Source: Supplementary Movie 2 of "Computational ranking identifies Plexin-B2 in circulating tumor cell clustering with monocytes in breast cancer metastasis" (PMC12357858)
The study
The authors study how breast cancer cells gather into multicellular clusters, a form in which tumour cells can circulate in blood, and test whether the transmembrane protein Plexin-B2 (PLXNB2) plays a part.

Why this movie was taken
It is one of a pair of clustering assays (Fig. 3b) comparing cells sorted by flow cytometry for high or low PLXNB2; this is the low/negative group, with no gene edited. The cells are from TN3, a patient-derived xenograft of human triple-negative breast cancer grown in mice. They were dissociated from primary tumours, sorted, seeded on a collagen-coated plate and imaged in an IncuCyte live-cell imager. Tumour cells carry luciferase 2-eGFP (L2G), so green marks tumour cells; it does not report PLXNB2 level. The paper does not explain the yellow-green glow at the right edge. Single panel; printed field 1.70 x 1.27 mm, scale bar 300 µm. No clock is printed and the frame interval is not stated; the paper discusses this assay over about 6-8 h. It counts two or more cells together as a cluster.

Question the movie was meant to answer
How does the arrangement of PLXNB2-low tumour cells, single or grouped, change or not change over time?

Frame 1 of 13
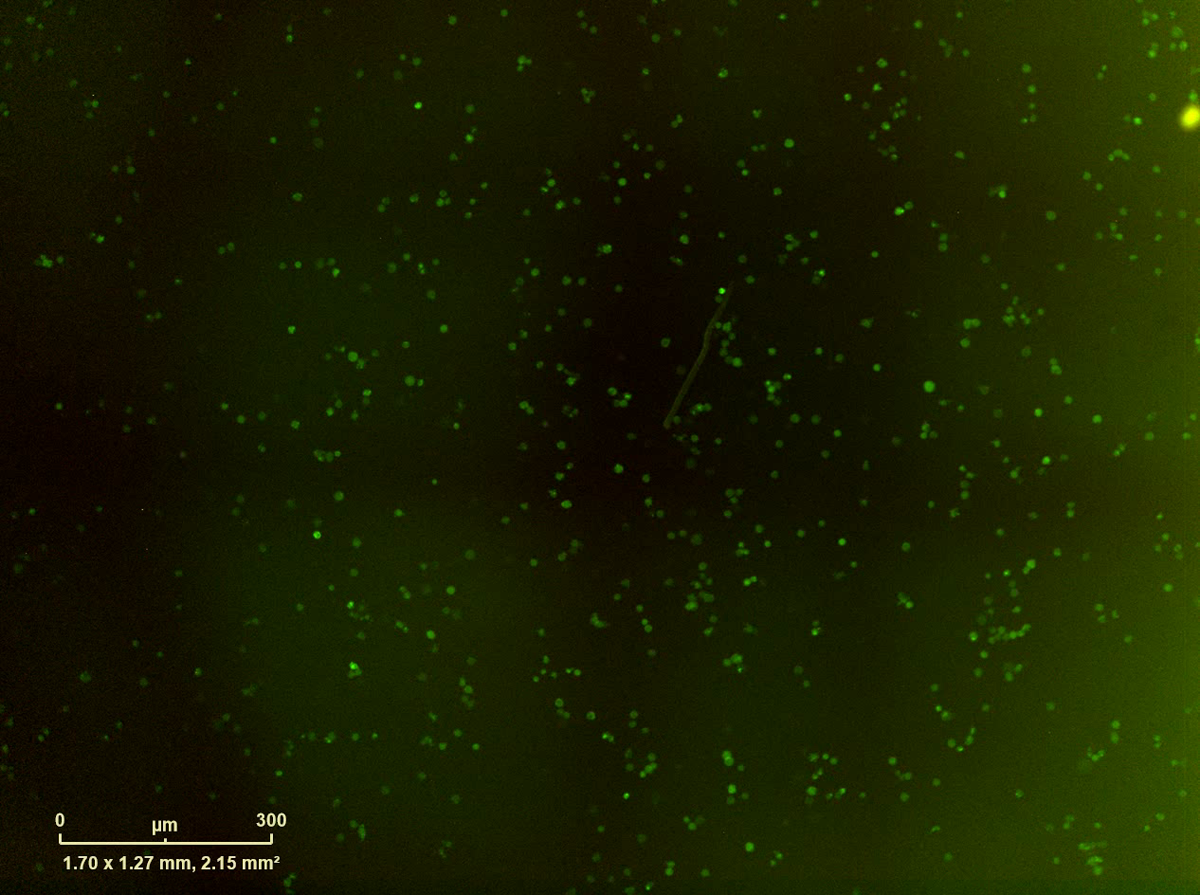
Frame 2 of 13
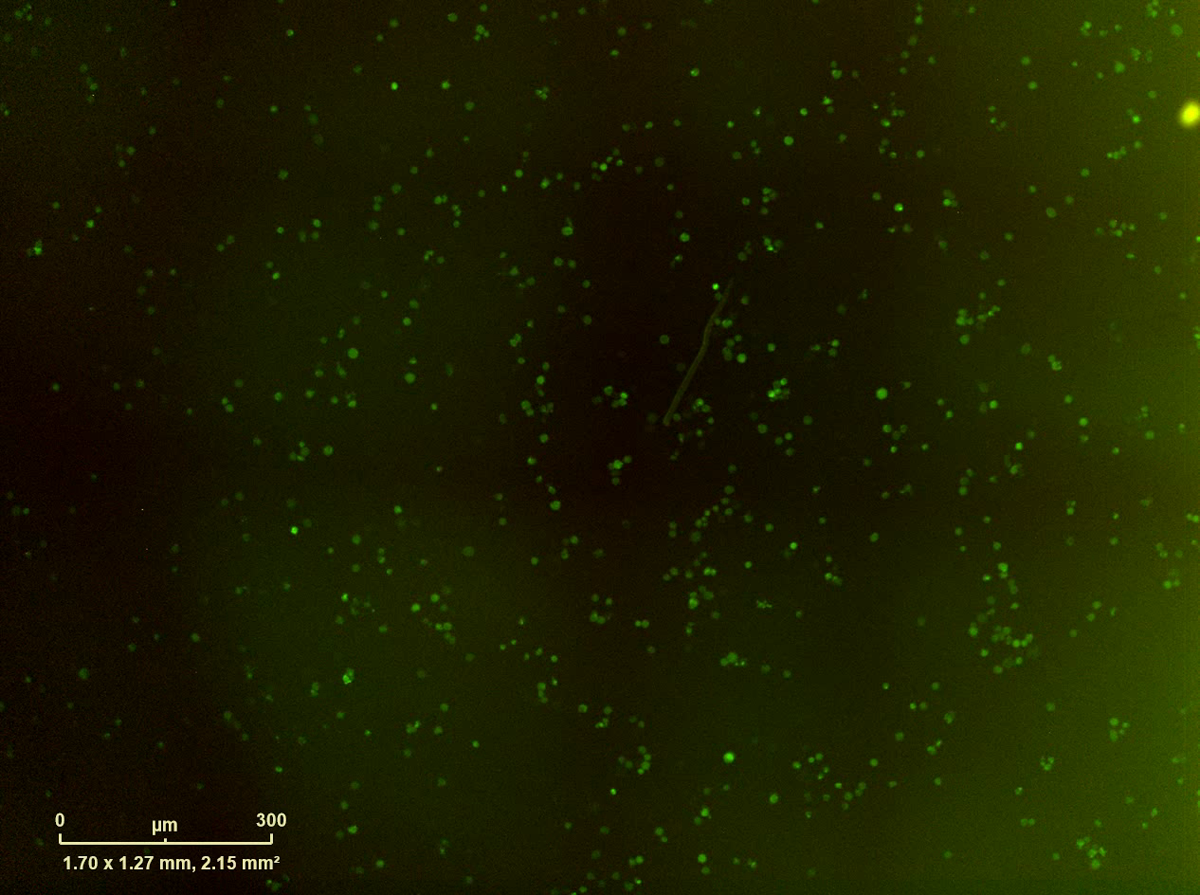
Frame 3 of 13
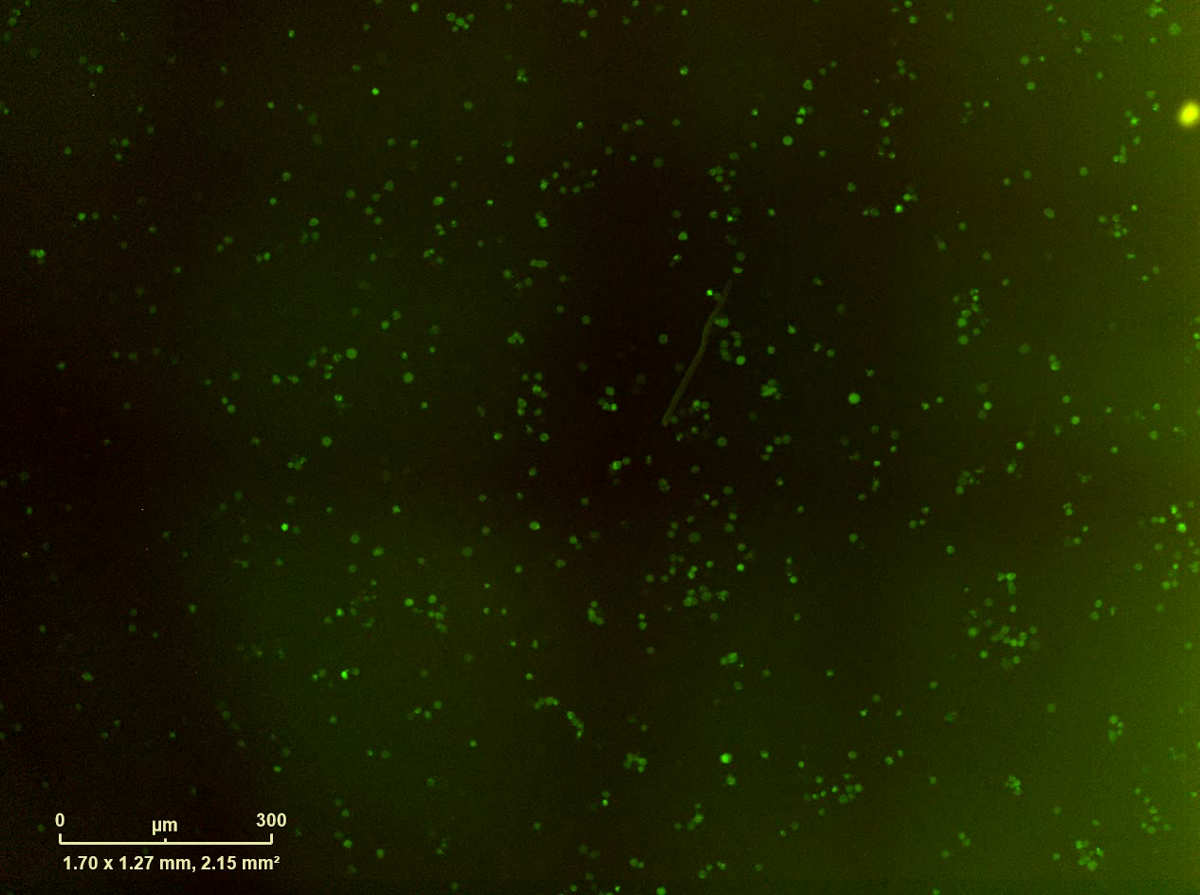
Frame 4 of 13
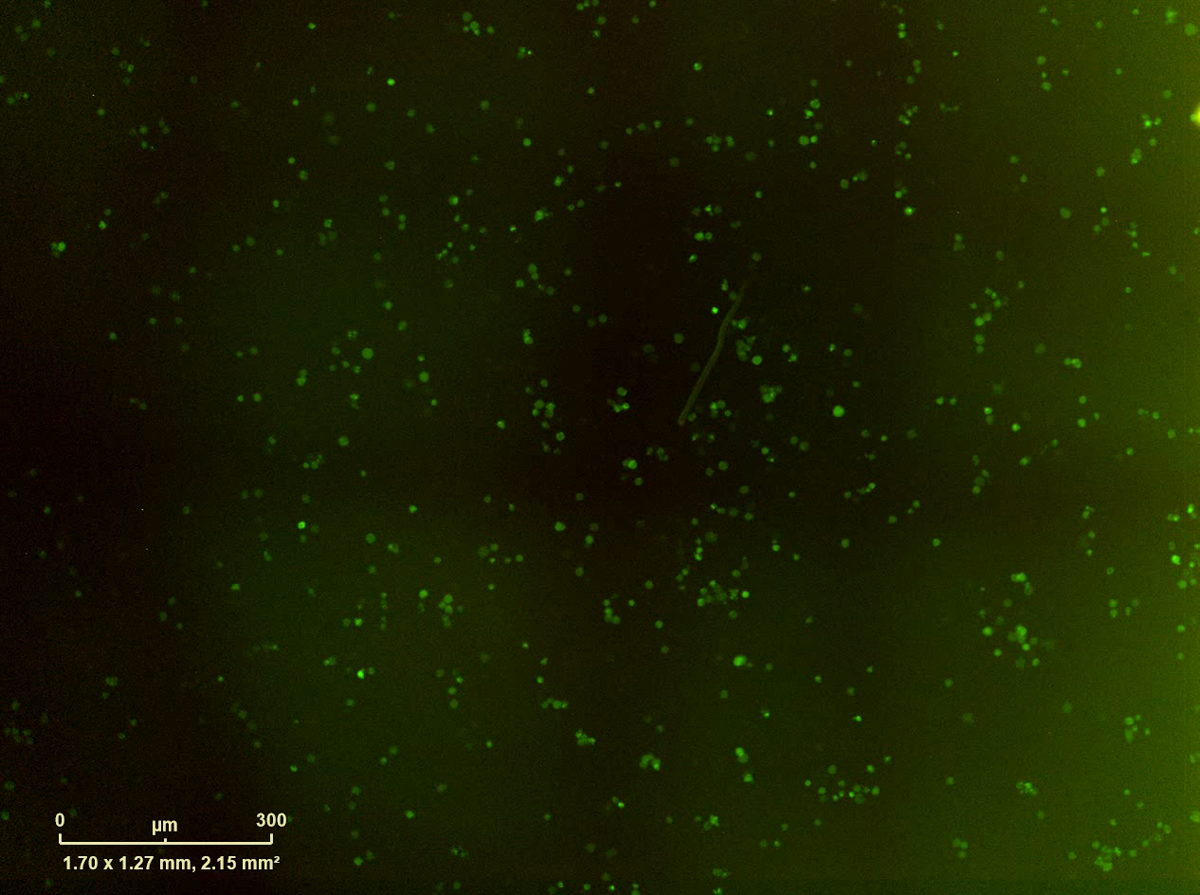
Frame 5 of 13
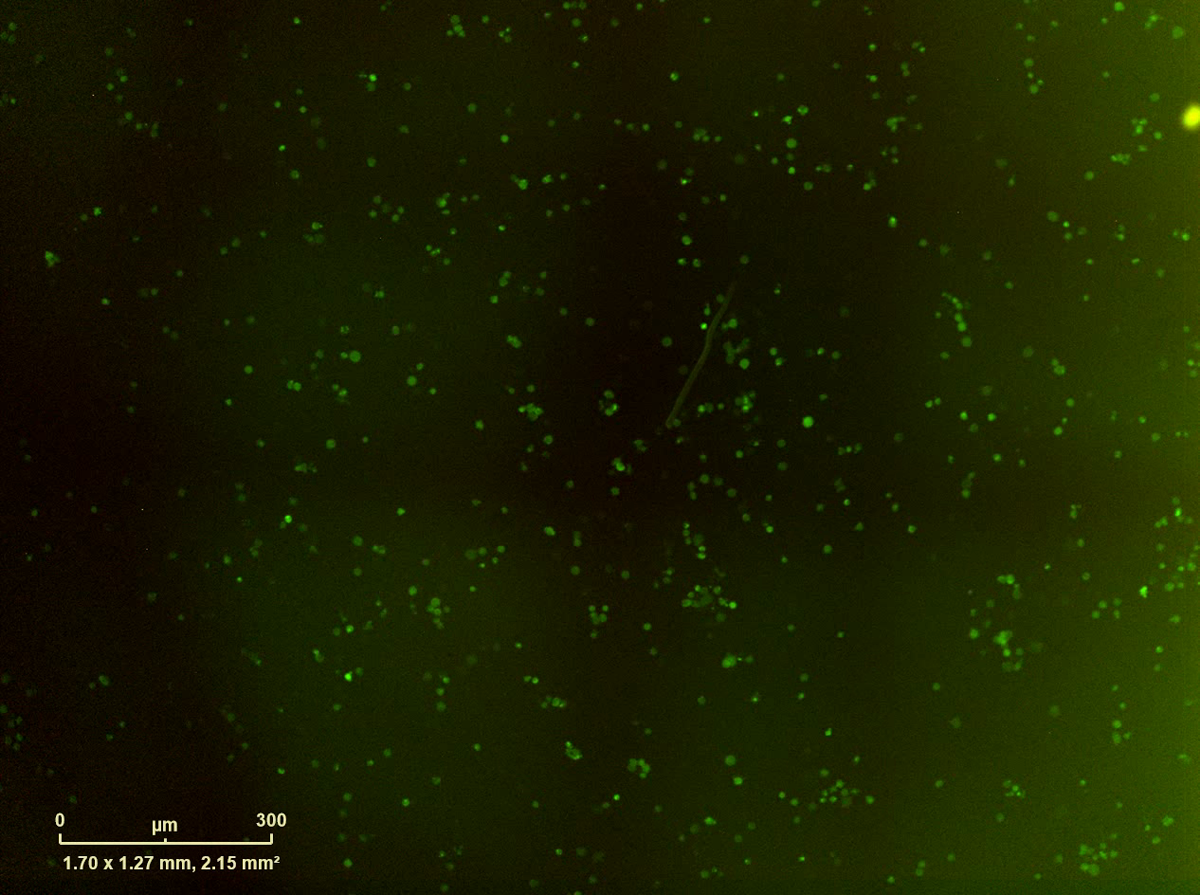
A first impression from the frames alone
The low and high groups differ before aggregation begins, but their gains are similar in absolute terms. The notes' measurements give large objects (over 350 µm²) as 3% rising to 11% of bright area here, against 27% rising to 35% in the high group: about 8 percentage points each. Inference: within these two fields, the difference is mostly present at the first frame, so PLXNB2 may affect resistance to dissociation, very early aggregation before imaging, or doublet carry-over in the sort rather than the observed rate of clustering. PLXNB2-positive doublets would be preferentially gated as high if either member is positive.

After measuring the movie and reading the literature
High-Plexin cells already clumped when filming starts
In one film per group, breast cancer cells with high Plexin-B2 were already about twice as clumped as low cells in the first picture; this did not clearly repeat in two other pairs of films, its cause is untested, and the films cannot show which group then clumped faster.

Two limits come first. The sorted suspensions, the singlet gates and replicate TN3 wells could not be examined, so the cause is untested; and in the two other film pairs measured, none showed a comparable starting gap (0 of 2). Everything below concerns one field per group.

The assay asks whether tumour cells with more PLXNB2 gather faster, which needs both groups to begin alike. In this pair they do not. At the first frame about 70 of 592 high-group objects exceed 350 µm², against about 23 of 523 in the low group. The gap in area share excludes zero in 9 of 9 threshold and cutoff combinations, including cutoffs scaled to each movie's single cells, and exceeds random placement. Clumps are visible in high-group frame 1 and smaller groups in the low group. A cell-centre contact count saw no gap, but it also missed visible clumps.

Equal gains of eight points are not established. Gains run from similar (+5.2 high, +4.3 low) to unequal (+15, +4) by threshold. With size-scaled cutoffs they run from -5.2 to +9.4 in high and +1.8 to +10.3 in low. The difference includes zero in 9 of 9 combinations, with wide intervals. High single cells also enlarge and brighten, which inflates fixed cutoffs. These films cannot rank clustering rates.

The gap is not shown to belong to PLXNB2. The TN1 sort starts almost wholly single (0.028 high, 0.000 low) and ends with the low group ahead in my green-only measure, against the published Fig. 5k average. The 231 knockout starts no less aggregated than its control and ends less aggregated, although cells moved in and out of view.

The likeliest reading, about 60%, is that small groups existed in this high well before filming, from incomplete dissociation, sorted doublets or aggregation before frame 1. Fig. 3a shows no singlet gate, which is only suggestive. A one-field accident is the main rival.

The paper does not report the gap. Fig. 3c plots equal starts over replicate experiments and Fig. 3b's 0 h panels look mostly single. These averages outweigh one film as evidence about the groups, though they disagree with frame 1 if it is 0 h. The time-zero single-cell check is described for cell lines only. The nearest assay opened, PMC8120216, sorts xenograft cells on other proteins, with no starting gap in the passages read. What remains is a caution about this film pair. The deciding test is singlet-gated, imaged suspensions in replicate wells with matched first frames.

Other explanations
1. One-field or loading accident, i.e. the wells differ but not because of PLXNB2 (about 25%; it can coexist with early clumps). For: one field per group, High carries about 1.5x the bright area (114,134 vs 75,669 µm²), no comparable gap in 2 of 2 other pairs, published averages start equal. Against: intervals exclude zero within these fields and random placement predicts only a few points. Well-to-well variation is unmeasured.
2. Larger or brighter High cells merging optically (about 10%). For: singlet area +8% at frame 1, later growth and brightening, and no baseline gap in the contact count. Against: the gap remains with singlet-scaled cutoffs; clumps are visible. Stronger for the gains than for the baseline.
3. Other, including a sort or plating difference not considered (about 5%).
Within the best explanation: (a) carry-over with doublets gated as high if either member is positive, plausible and untested; (b) PLXNB2 making cells resist dissociation, no direct evidence (0.08); (c) fast aggregation before frame 1, favoured by Fig. 3c, where most of the cluster-count rise is by 2 h, and by the nearly flat films, if frame 1 is later than 0 h.

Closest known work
Nearest opened: PMC12357858 (source): same assay; reports the endpoint gap but plots equal starts. PMC8120216 (opened): same group's collagen assay with xenograft cells sorted on CD44/EGFR; 40 µm straining, stated single-cell suspension, about 200 µm² per cell, images every 2-4 h; same design, other proteins, no starting gap in passages read. A 40 µm mesh could pass small clumps (inference). PMC8358026 (opened): ICAM1+ vs ICAM1- cells sorted from TN3/TN1; bigger clusters in positives, no starting gap in passages read. Abstract only: PMC6592685, many flow-cytometry doublets are truly attached blood immune cells, the general kind of explanation; PMC1215486, Plexin-B2/B3 mediate Ca2+/Mg2+-dependent aggregation; PMC8517024, Plexin-B2 alters cell-cell adhesion in stem cells. What is left as new: only that one published High/Low film pair differs at frame 1, unlike the plotted time zero.

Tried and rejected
Cell-centre contact fraction with a jitter null: showed no baseline gap, but missed visible clumps, so not used either way. Correlation matching of Fig. 3b panels: weak and sometimes in the wrong group; a check returned no output. Point voting with positive controls: no match. Equal gains of 8 points: rejected as a number, since it moves with threshold and size scaling. Cell density as sole cause of the baseline gap: rejected by random placement, though that null does not model optical blur. Saturation and overall fading: saturated fraction about 0.0002 and mean intensity steady. Clustering gains in Movies 9/10 and 21/22 as a test of rate: not used, because cells entered or left the field or the colour mask was incomplete.

